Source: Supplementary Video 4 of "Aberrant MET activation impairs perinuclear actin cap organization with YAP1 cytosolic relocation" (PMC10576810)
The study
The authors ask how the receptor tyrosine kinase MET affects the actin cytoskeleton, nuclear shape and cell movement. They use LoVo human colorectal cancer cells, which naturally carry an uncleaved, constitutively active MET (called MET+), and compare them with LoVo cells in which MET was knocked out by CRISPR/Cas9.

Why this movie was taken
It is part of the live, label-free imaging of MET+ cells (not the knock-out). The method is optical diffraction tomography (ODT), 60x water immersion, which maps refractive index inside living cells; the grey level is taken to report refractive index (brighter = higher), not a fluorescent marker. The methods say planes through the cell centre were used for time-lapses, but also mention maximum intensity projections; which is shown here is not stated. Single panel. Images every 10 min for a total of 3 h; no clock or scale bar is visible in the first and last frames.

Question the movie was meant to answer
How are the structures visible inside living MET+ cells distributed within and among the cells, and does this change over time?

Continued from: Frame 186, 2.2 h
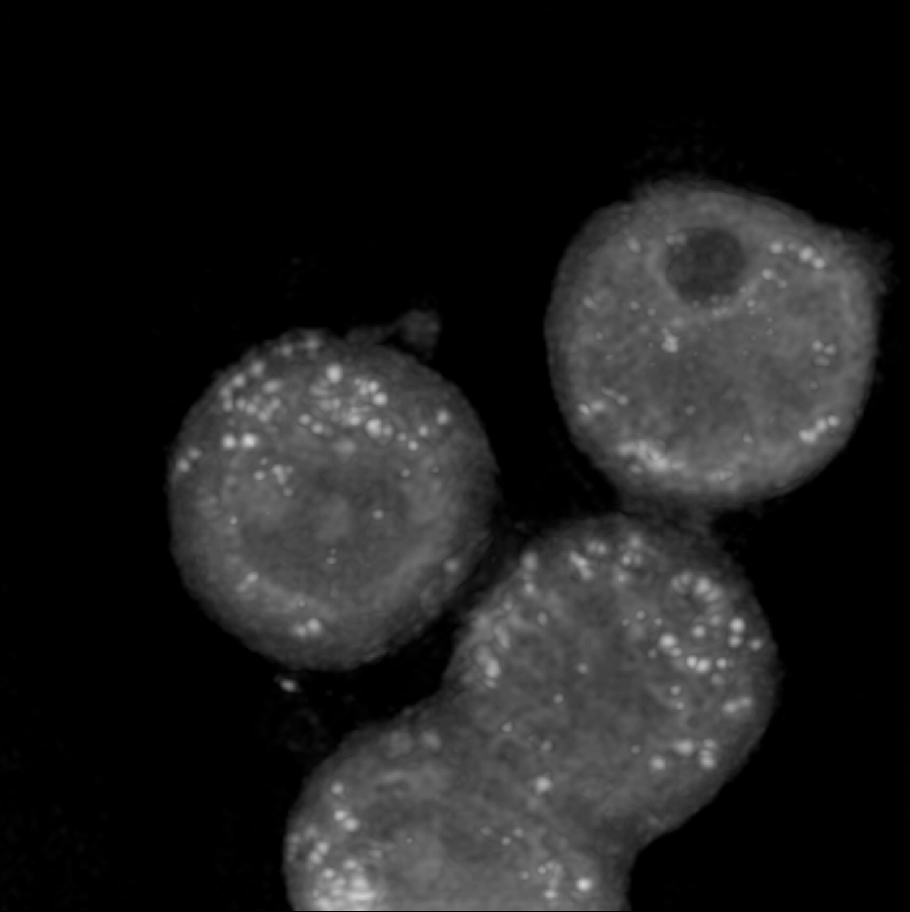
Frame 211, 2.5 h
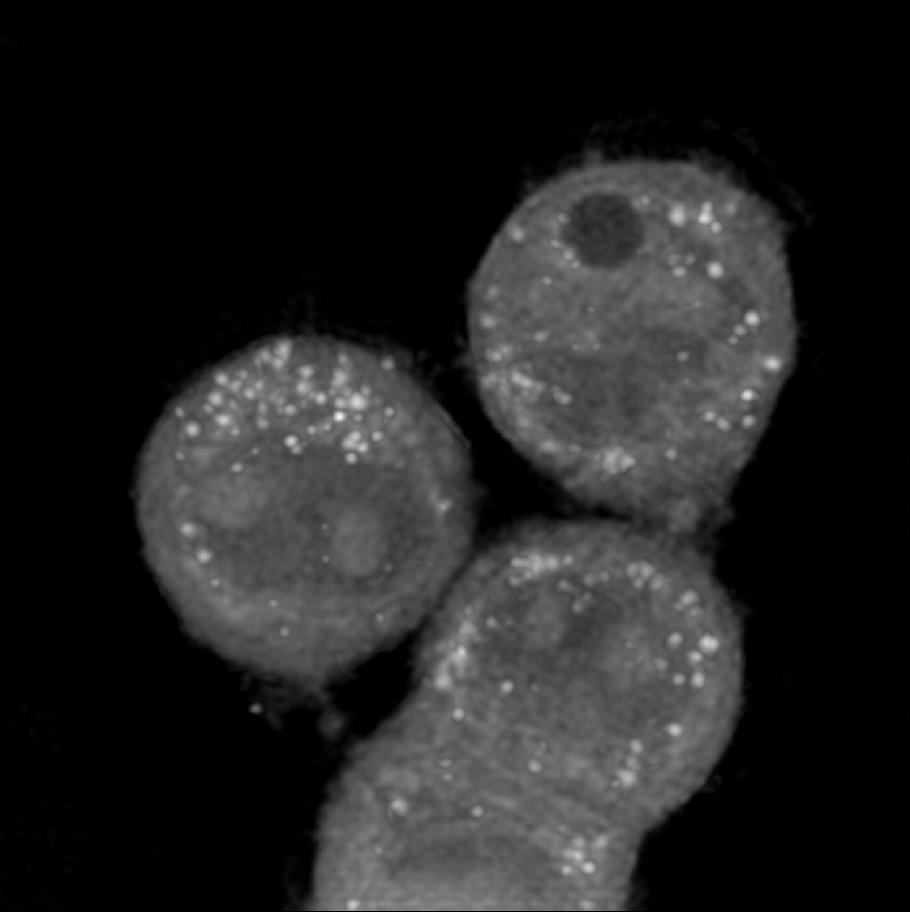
The vacuolated cell is still remodelling its cortex, now while moving against its neighbours. It turns angular by 2.4 h, then by 2.5 h rounds on its free side but tapers to a point where it still touches the middle cell. Its body has swung toward the granule-capped cell, almost closing the gap. It probably pivots about a tether to the middle cell, either an adhesion or a remaining bridge from their division, while cortical tension rounds the rest. A dense clump of granules gathers on its outer flank at 2.4 h and disperses into a chain by 2.5 h, so the clustering is short-lived; the vacuole is unchanged.

The middle cell now shows a granule-poor nucleus with paler bodies, probably nucleoli, set away from the lower cell. Because nucleoli normally disassemble in mitosis and rebuild afterwards, this suits a daughter entering G1 about an hour after cleavage. The notch beside its contact with the lower cell softens, suggesting compaction.

The granule-capped cell tightens its cap beside a nucleus with two probable nucleoli. The stalked material there is gone, while wispy material, perhaps small blebs or retraction fibres, persists at its opposite pole.

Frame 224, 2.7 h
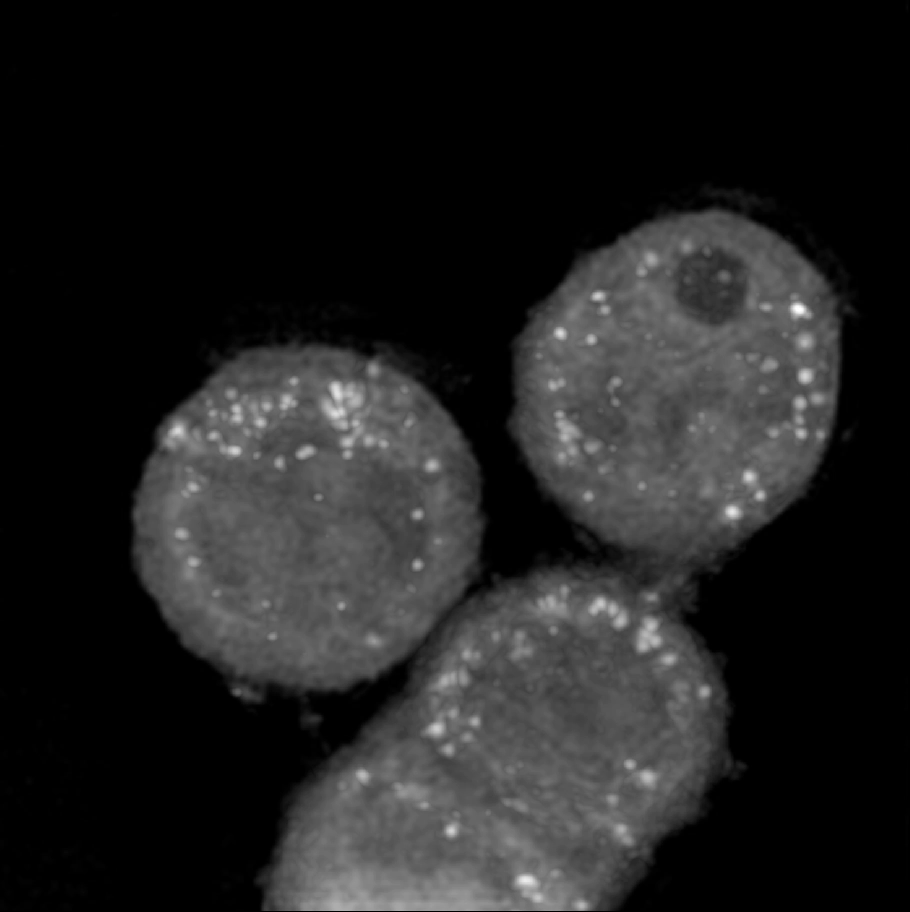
The vacuolated cell swings away from the granule-capped cell and reopens the gap between them, so their approach was brief. Its vacuole and outer-flank granules turn in the same direction while keeping much of their arrangement. This suggests that the cell, or its cytoplasm as a unit, rotated, rather than motors moving each granule separately. The tapered point has largely drawn in, probably through cortical tension, but a ragged link still joins the middle cell at the same site. This supports the pivot idea, whether the link is an adhesion or a remnant of the bridge between these probable sisters.

The middle cell's granules now surround a smoother nucleus-like region, consistent with exclusion from it, and a slanting boundary shows more clearly that the lower cell is separate. The granule-capped cell keeps its polarity, with its cap compacted into a band and a tight clump.

Paler nuclear bodies fade in both cells together, and specks reappear over the vacuole. A focal change explains this better than simultaneous nucleolar disassembly, so mitotic entry is not indicated.

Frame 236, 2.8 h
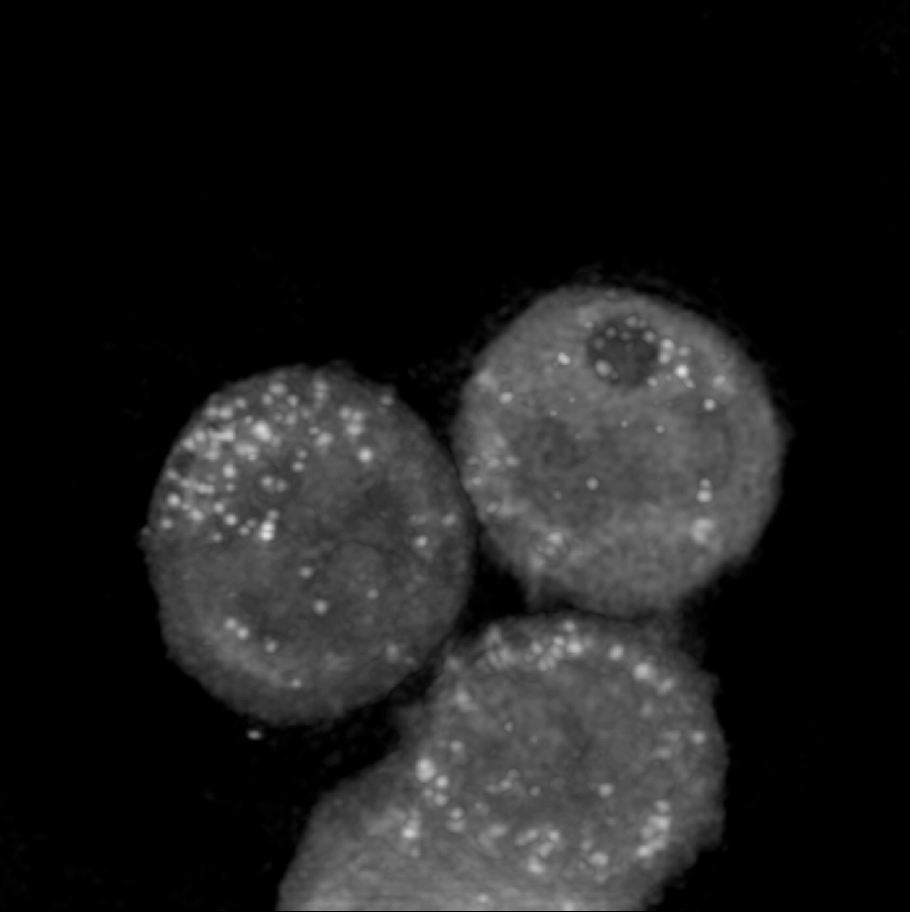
The vacuolated cell moves back against the granule-capped cell, so their contact is intermittent, not lost after one brief approach. Its vacuole keeps its size and roughly its place, so this is mostly whole-body movement with little rotation. The cell also closes most of its gap to the middle cell, and the ragged link gives way to a closer apposition with a small point nearer the three-cell junction. This weakens my fixed adhesive-pivot idea: adhesions probably remodel along a compliant contact while cortical tension keeps the bodies round.

Its outer-flank granule chain has thinned, while more granules lie beside and over the vacuole. They may be docking there, but overlap in depth is equally plausible.

The granule-capped cell loosens its band and clump into a broad patch, shifted away from the vacuolated cell; polarity persists although packing changes. A pale, probable nucleolus reappears in its nucleus, supporting interphase and a focal explanation for its earlier fading. The middle cell keeps its peripheral granules, with more now along the lower-cell contact.

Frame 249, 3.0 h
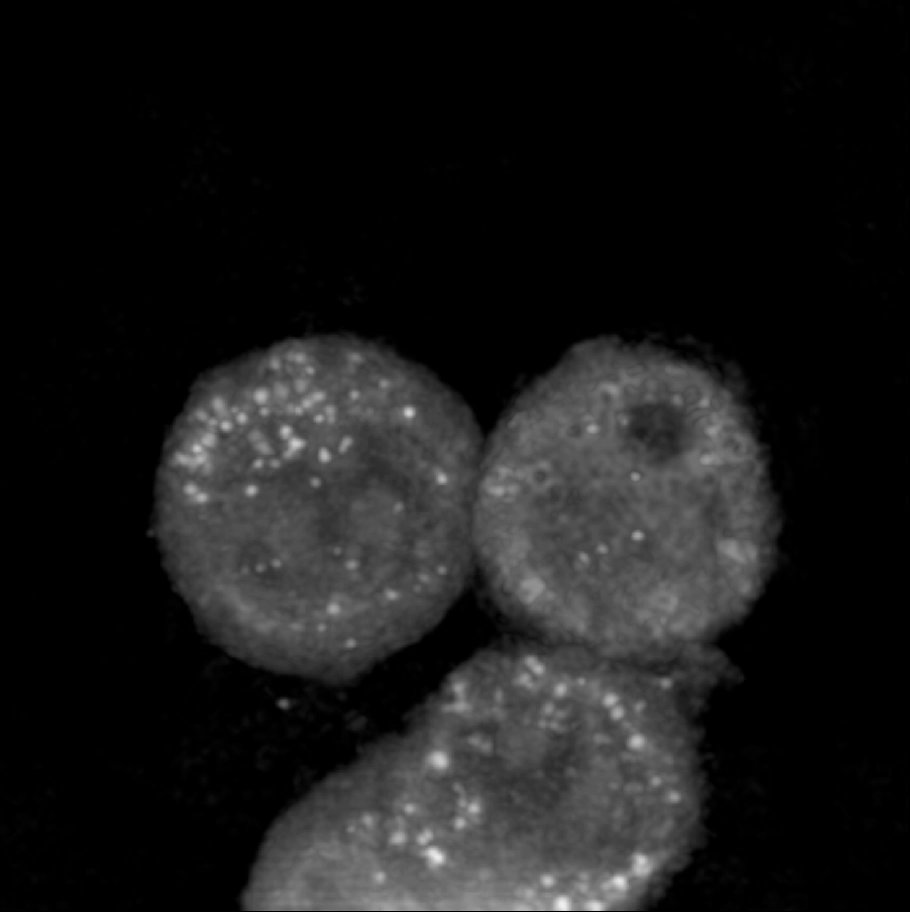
The cells pack more closely as the movie ends. The vacuolated cell slides along the granule-capped cell into a broader, nearly gap-free contact, and presses against the middle cell. This supports adhesions that remodel rather than a fixed pivot. A ragged flap now spreads from the middle cell beside their contact, perhaps a small actin-driven ruffle, though its owner is not certain.

The middle cell elongates toward the lower cell. Granules along their border thin out and collect in an inner-flank group and an outer-flank row, leaving a nucleus-like centre with a paler body, probably a nucleolus. Their boundary has become indistinct, more likely through overlap or focus than fusion.

The granule-capped cell keeps its cap beside a nucleus with a clearer probable nucleolus. In the vacuolated cell, bright granules fade, small ring-like bodies appear and the vacuole looks smaller and blurred; focus probably explains this, so the docking I suggested earlier remains unsupported. Across 3 h the cells have gone from two to probably four daughters of two divisions, and granules stay unevenly placed within most cells while local clusters repeatedly rearrange.

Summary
Two LoVo MET+ cells probably both divide in this movie, and their daughters remodel cortex and contents while adhering. At 0.0 h a mitotic cell sits against a vacuolated neighbour with a bordered nucleus. Its chromosomes apparently align by 0.3 h, separate by 0.4 h, and it cleaves by 0.6 h, probably through actomyosin contraction. One daughter's lobes, probably polar blebs, retract by 0.7 h. Nucleus-like centres re-form, while granules become polar in one daughter and a flank crescent in the other (0.7–1.3 h).

The neighbour's nuclear border is lost by 0.6 h. By 1.5 h it has probably divided into the vacuolated cell and the angular middle cell. Each has about two thirds of its cross-section, as halving a volume predicts, and both bear blebs or lobes mainly away from each other. The anaphase itself fell between images, so this is an inference. The middle cell's lobes withdraw by 1.8 h; less dense centres emerge in both cells by about 2.2 h and probable nucleoli in the middle cell by 2.5 h. From 1.8 to 3.0 h the vacuolated cell protrudes, rounds and pivots, making and breaking contacts until the cells pack closely. In the study's MET knock-out recording, dividing cells also round, bleb at their poles and stay clustered, so these behaviours cannot be assigned to MET.

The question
The movie answers partly. High-index granules, probably including lipid droplets, are unevenly distributed within cells and do change over time. They lie mostly outside nucleus-like regions, as polar caps, flank crescents or peripheral rows (0.7, 1.5, 2.5 h). Cell division repartitions them (0.4–0.7 h, and probably by 1.5 h), and interphase-like cells regroup them within 10–20 min. One pattern lasts: the capped cell stays polarised from 1.5 to 3.0 h, though its packing varies. The low-index vacuole passes whole to one daughter at nearly constant size. Differences in granule load between cells are less secure. Granule identity, number and true depth are unresolved, because refractive index is not specific, the projection method is unstated, focus may shift and 10 min intervals prevent tracking.

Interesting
1. The first division's daughters hold similar granule numbers, but the larger clumps go mainly to one, which has about 1.5 to 1.9 times the granule signal at 0.4–0.6 h. By 0.7 h the visible totals are nearly equal, with that daughter partly out of view. Clump partitioning could be chance or reflect tethering. I am fairly sure of the early difference, unsure of lasting inequality. Lipid-droplet and lysosome dyes with 3D counts across many divisions would test it.

2. The capped cell holds its granules at one pole for about 1.5 h while its contacts change. Dynein could gather them near the centrosome, or the nucleus could simply crowd them aside. The polarity is clear, the mechanism speculative. Label centrosome, nucleus and microtubules, then inhibit dynein or depolymerise microtubules.

3. A single round, low-index compartment keeps its size through a probable mitosis and ends up in one daughter; its smaller look at 3.0 h may be focal. It could be a macropinosome-derived vacuole or an intracellular lumen. If it is a future lumen, one daughter alone inherits it. Persistence is clear, identity unknown. Test with fluid-phase dextran, LAMP1 and apical markers, comparing MET knock-out and inhibited cells.

